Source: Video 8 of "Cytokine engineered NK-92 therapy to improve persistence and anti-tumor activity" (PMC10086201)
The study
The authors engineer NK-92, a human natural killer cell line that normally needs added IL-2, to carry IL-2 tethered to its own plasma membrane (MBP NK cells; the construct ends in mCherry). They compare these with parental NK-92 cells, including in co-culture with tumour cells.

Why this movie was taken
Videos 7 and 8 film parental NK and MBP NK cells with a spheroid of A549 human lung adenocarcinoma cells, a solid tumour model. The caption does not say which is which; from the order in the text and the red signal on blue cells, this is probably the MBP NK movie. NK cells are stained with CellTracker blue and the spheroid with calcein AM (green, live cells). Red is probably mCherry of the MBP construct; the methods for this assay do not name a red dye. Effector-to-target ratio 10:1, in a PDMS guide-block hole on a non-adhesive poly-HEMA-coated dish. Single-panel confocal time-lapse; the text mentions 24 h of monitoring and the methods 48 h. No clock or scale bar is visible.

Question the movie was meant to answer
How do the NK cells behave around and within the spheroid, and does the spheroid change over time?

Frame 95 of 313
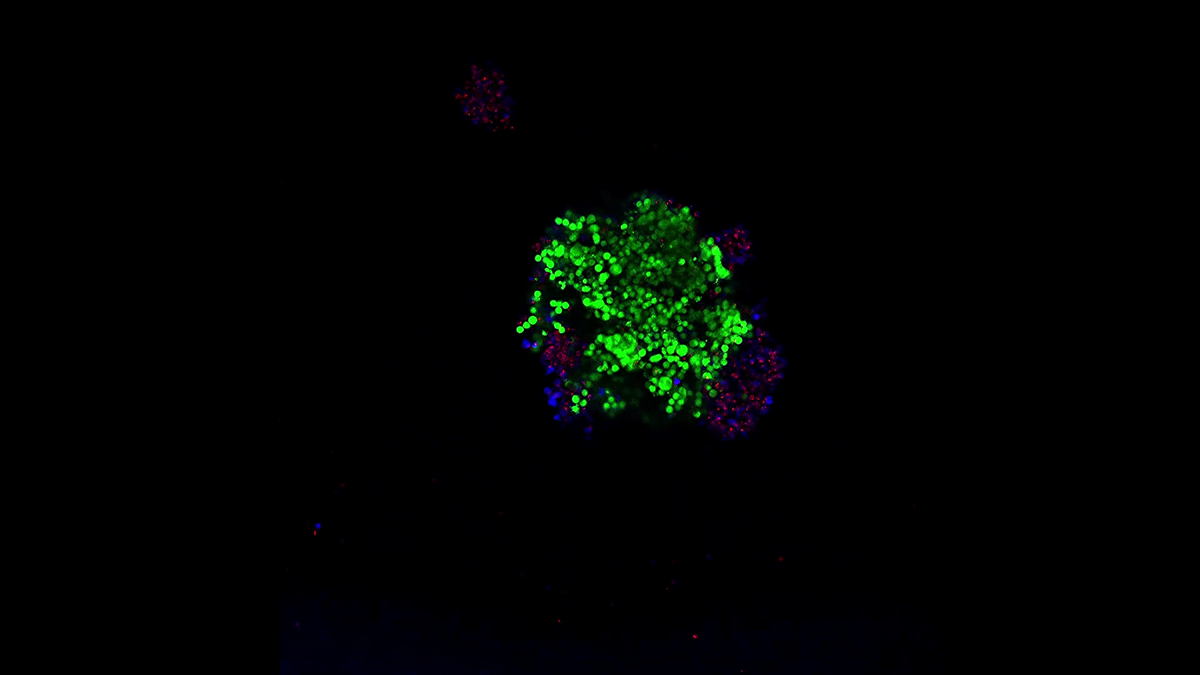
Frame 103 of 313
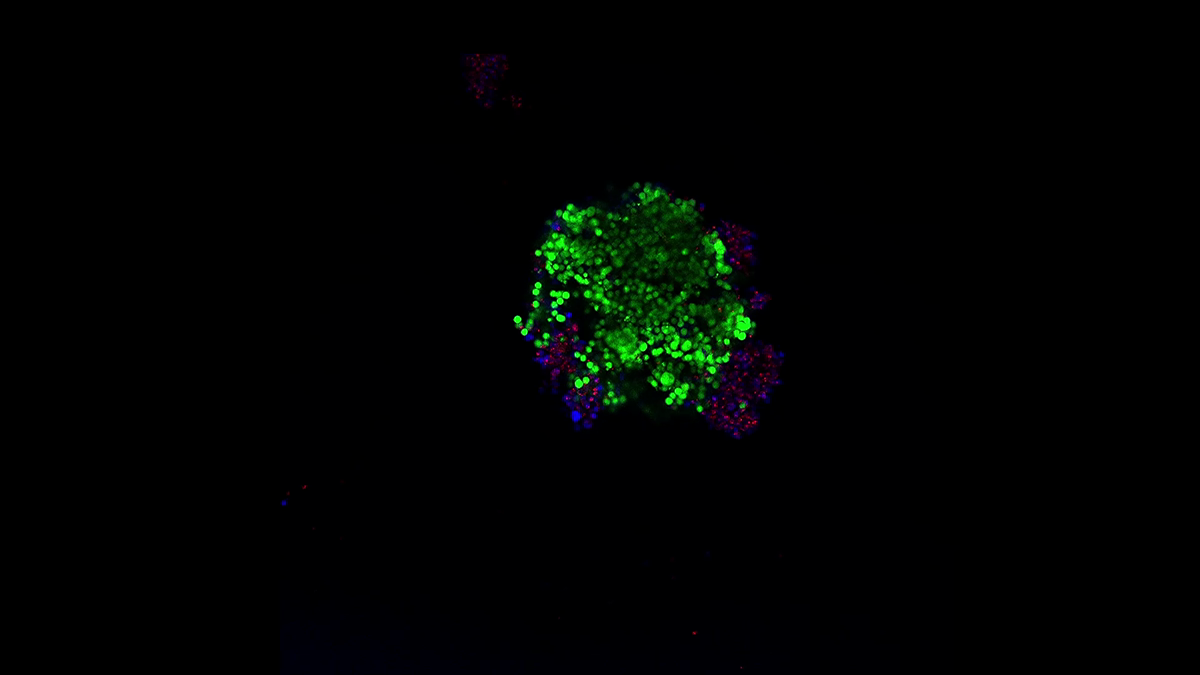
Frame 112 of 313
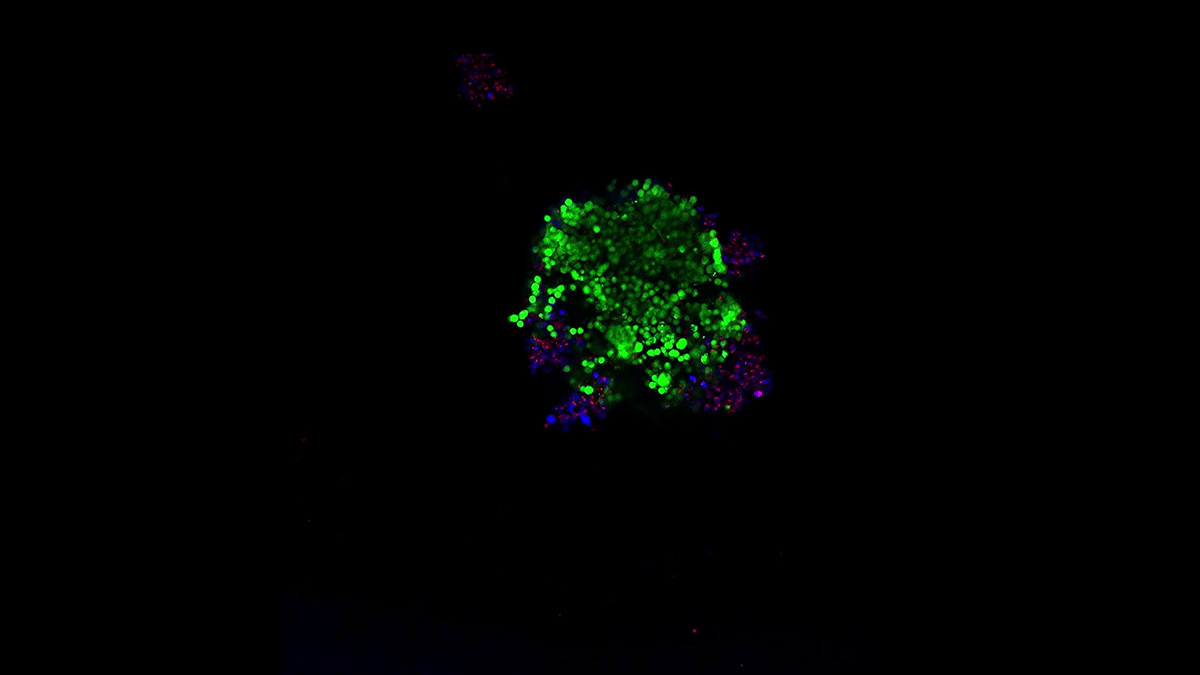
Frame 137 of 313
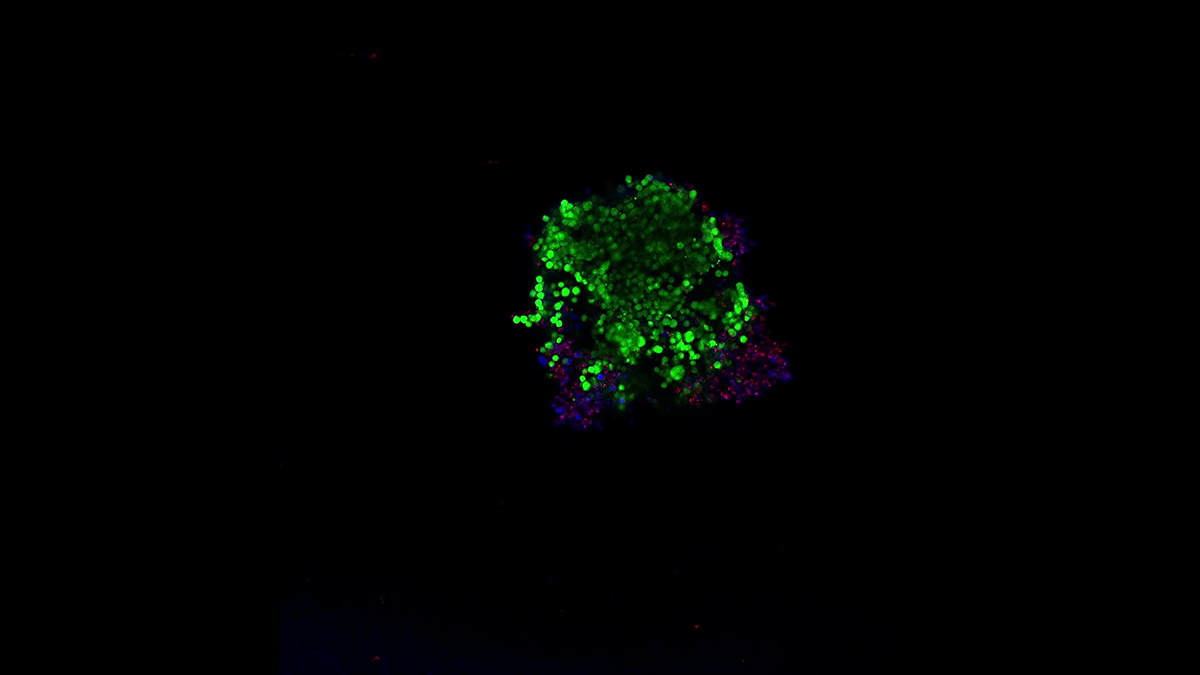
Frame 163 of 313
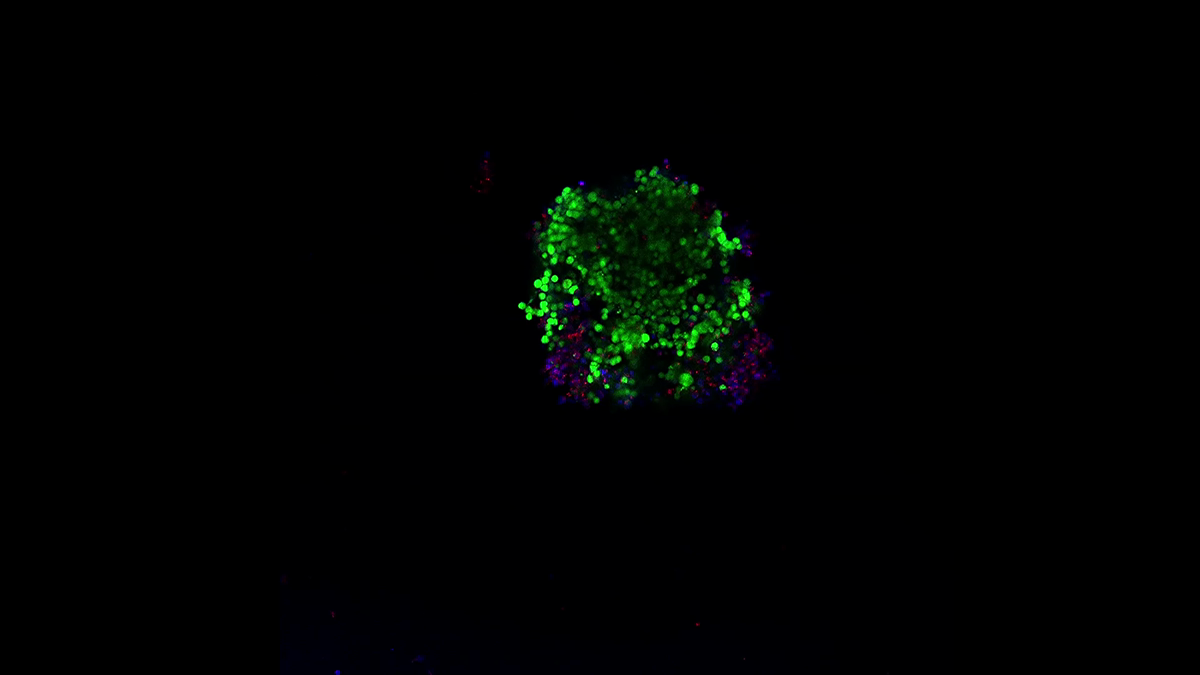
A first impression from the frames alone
The tumour appears to split along a boundary between a compact core and a loose rim. Seen: the gaps do not open at random. One runs between the dim central mass and the left strip. A second runs between that mass and the right-hand strip and lobe. By the end a cohesive core carries arms of brighter, rounder A549 cells. The left cavity lies where dark gaps were already visible in frame 1. Inference: existing architecture, such as weaker junctions or less matrix in the rim, may set where NK traction or killing can break the tumour. Shrinkage of the core away from its rim could contribute. The notes treat the loosening as local to NK contact and do not consider a core-rim plane of failure.

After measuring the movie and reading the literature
No built-in core-rim split in tumour ball
In the one tumour ball filmed with engineered killer cells, three large holes open, but they do not measurably follow a pre-set boundary between core and rim; one of the three enlarges a notch filled with killer cells, and the cause of the holes was not directly tested.

Does an A549 tumour ball under attack by engineered NK cells split along a built-in line between core and rim? The decisive tests, 3D stacks, a death dye, adhesion stains and replicate spheroids, cannot be run: there is one MBP spheroid in one plane. What can be tested came out against the idea.

The holes are real. Gap area within the initial outline rises at all three thresholds, and falls in the parental-NK movie. The movie holds 73 distinct images, about 20 min apart. The first reader's starting frame, 95, is an acquisition step, but it changes gap measures little.

After following the core, first-image gaps did not overlap final gaps beyond rotated copies at any of three thresholds (phi 0.05-0.10), although the same test finds the persistence of later gaps (phi about 0.7). One of three large gaps was clearly part-empty at first. A crude brightness boundary did predict loss, p 0.029; restricted to tissue it did not, in 0 of 3 windows.

The 'core' is doubtful as a separate tissue. It was not dimmer at the start (ratio 1.10) and dims later; Video 7 dims centrally too, though saturated. The paper's spheroid without NK cells has a dim centre, bright rim and clefts. The lower lobe and lower-right arm separate from the core by 20-28 px, but the left strip moves with it, and outward spreading is similar in Video 7.

What, then, makes the holes? In one of three, the left cavity, NK cells fill up to half the pocket as tumour signal falls, then thin out while the hole stays. That fits local erosion of a notch. I do not extend this to the whole spheroid: early NK position failed rotation tests, sparseness predicted loss better, and the lower/right gap had little in-plane NK with nearby NK favouring loss in only 1 of 3 windows. Sector loss does lean toward NK (rho 0.60-0.67), but this ranks second of 12 rotations. Spreading, thinning and tilt remain open for the other gaps. Killing is inferred, not seen.

The paper prints this spheroid in Fig. 6A and marks the left hole as a dead zone made by the NK cluster; it reports lost integrity. NK destruction of spheroids is known. What remains is a negative result from one spheroid.

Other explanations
1. Pre-set core-rim failure plane, about 10%. For: left cavity was part-empty at the start; crude gradient p 0.029; lower lobe and lower-right arm separate from the core. Against: initial gaps 0 of 3 thresholds, within-tissue boundary 0 of 3 windows, two of three gaps at least 79% filled at the start. One spheroid: a weak effect could be missed.
2. Progressive growth of already sparse tissue, about 40% as contributor. For: AUC 0.77-0.79, p 0.03-0.09, at 5-11 h; 0.72-0.77 in Video 7. Not specific to a core-rim line.
3. Spreading or loosening without killing, about 35% as contributor. For: Video 7 spreads as much and its hull grows 38838 to 51900 px, here 35462 to 43459; spheroid alone has clefts. Against: gap area falls in Video 7.
4. Tilt, z-drift or tissue leaving the plane, about 30% for the lower/right gap. For: core drifts about 32 px, haze below the lower lobe. Not excludable in one plane.
5. Dim core as a distinct compact tissue, about 15%. Against: not dimmer at the start; dim centres also in Video 7 and spheroid alone. Imaging depth or dye loss are ordinary alternatives (inference).
6. Core shrinkage: core area not measured; left strip moves with the core, against it on that side.

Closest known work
Nearest: PMC10086201 (opened), the source: same spheroid, same left hole reported as dead zone. Left as new: only the negative result that first-image gaps and the within-tissue brightness boundary do not detectably predict the holes (n = 1).
PMC4422268 (opened): primary NK gather at the periphery of cervical spheroids and destroy them; no fissure mapping.
PMC6417026 (opened): T and NK cells disrupt HT29 spheroid structure with apoptosis; no core-rim split in passages read.
PMC12520373 (opened): NK-induced death peaks centrally in KKU-213A and at edges in MDA-MB-231; structure may matter, no fissures.
PMC11671224 (opened): A549 spheroids lose compactness under a nanoparticle; no NK.
PMC8074759 (opened): A549 cohesion on poly-HEMA depends on AQP3; no NK.
PMC7796078 (opened): confocal depth limits in spheroids.
PMC11504426 (opened): NK-92 on breast/ovarian spheroids; nothing on splitting in passages read.

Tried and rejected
Brightness comparison across frame 95: acquisition step. Crude gradient result (p 0.029): did not survive restriction to tissue. Early-gap proximity test: 64% vs 56% area share, p 0.16. NK as general predictor of gap position: did not beat rotation. Separation of parts as evidence of splitting: similar outward movement in Video 7. Video 7 NK map of a check contaminated by green bleed; corrected in a check. Video 7 core/rim ratio limited by saturation of 21-42% of pixels. First tracking script failed. Cannot be run: 3D shape, death, E-cadherin or matrix, replicate MBP spheroids.

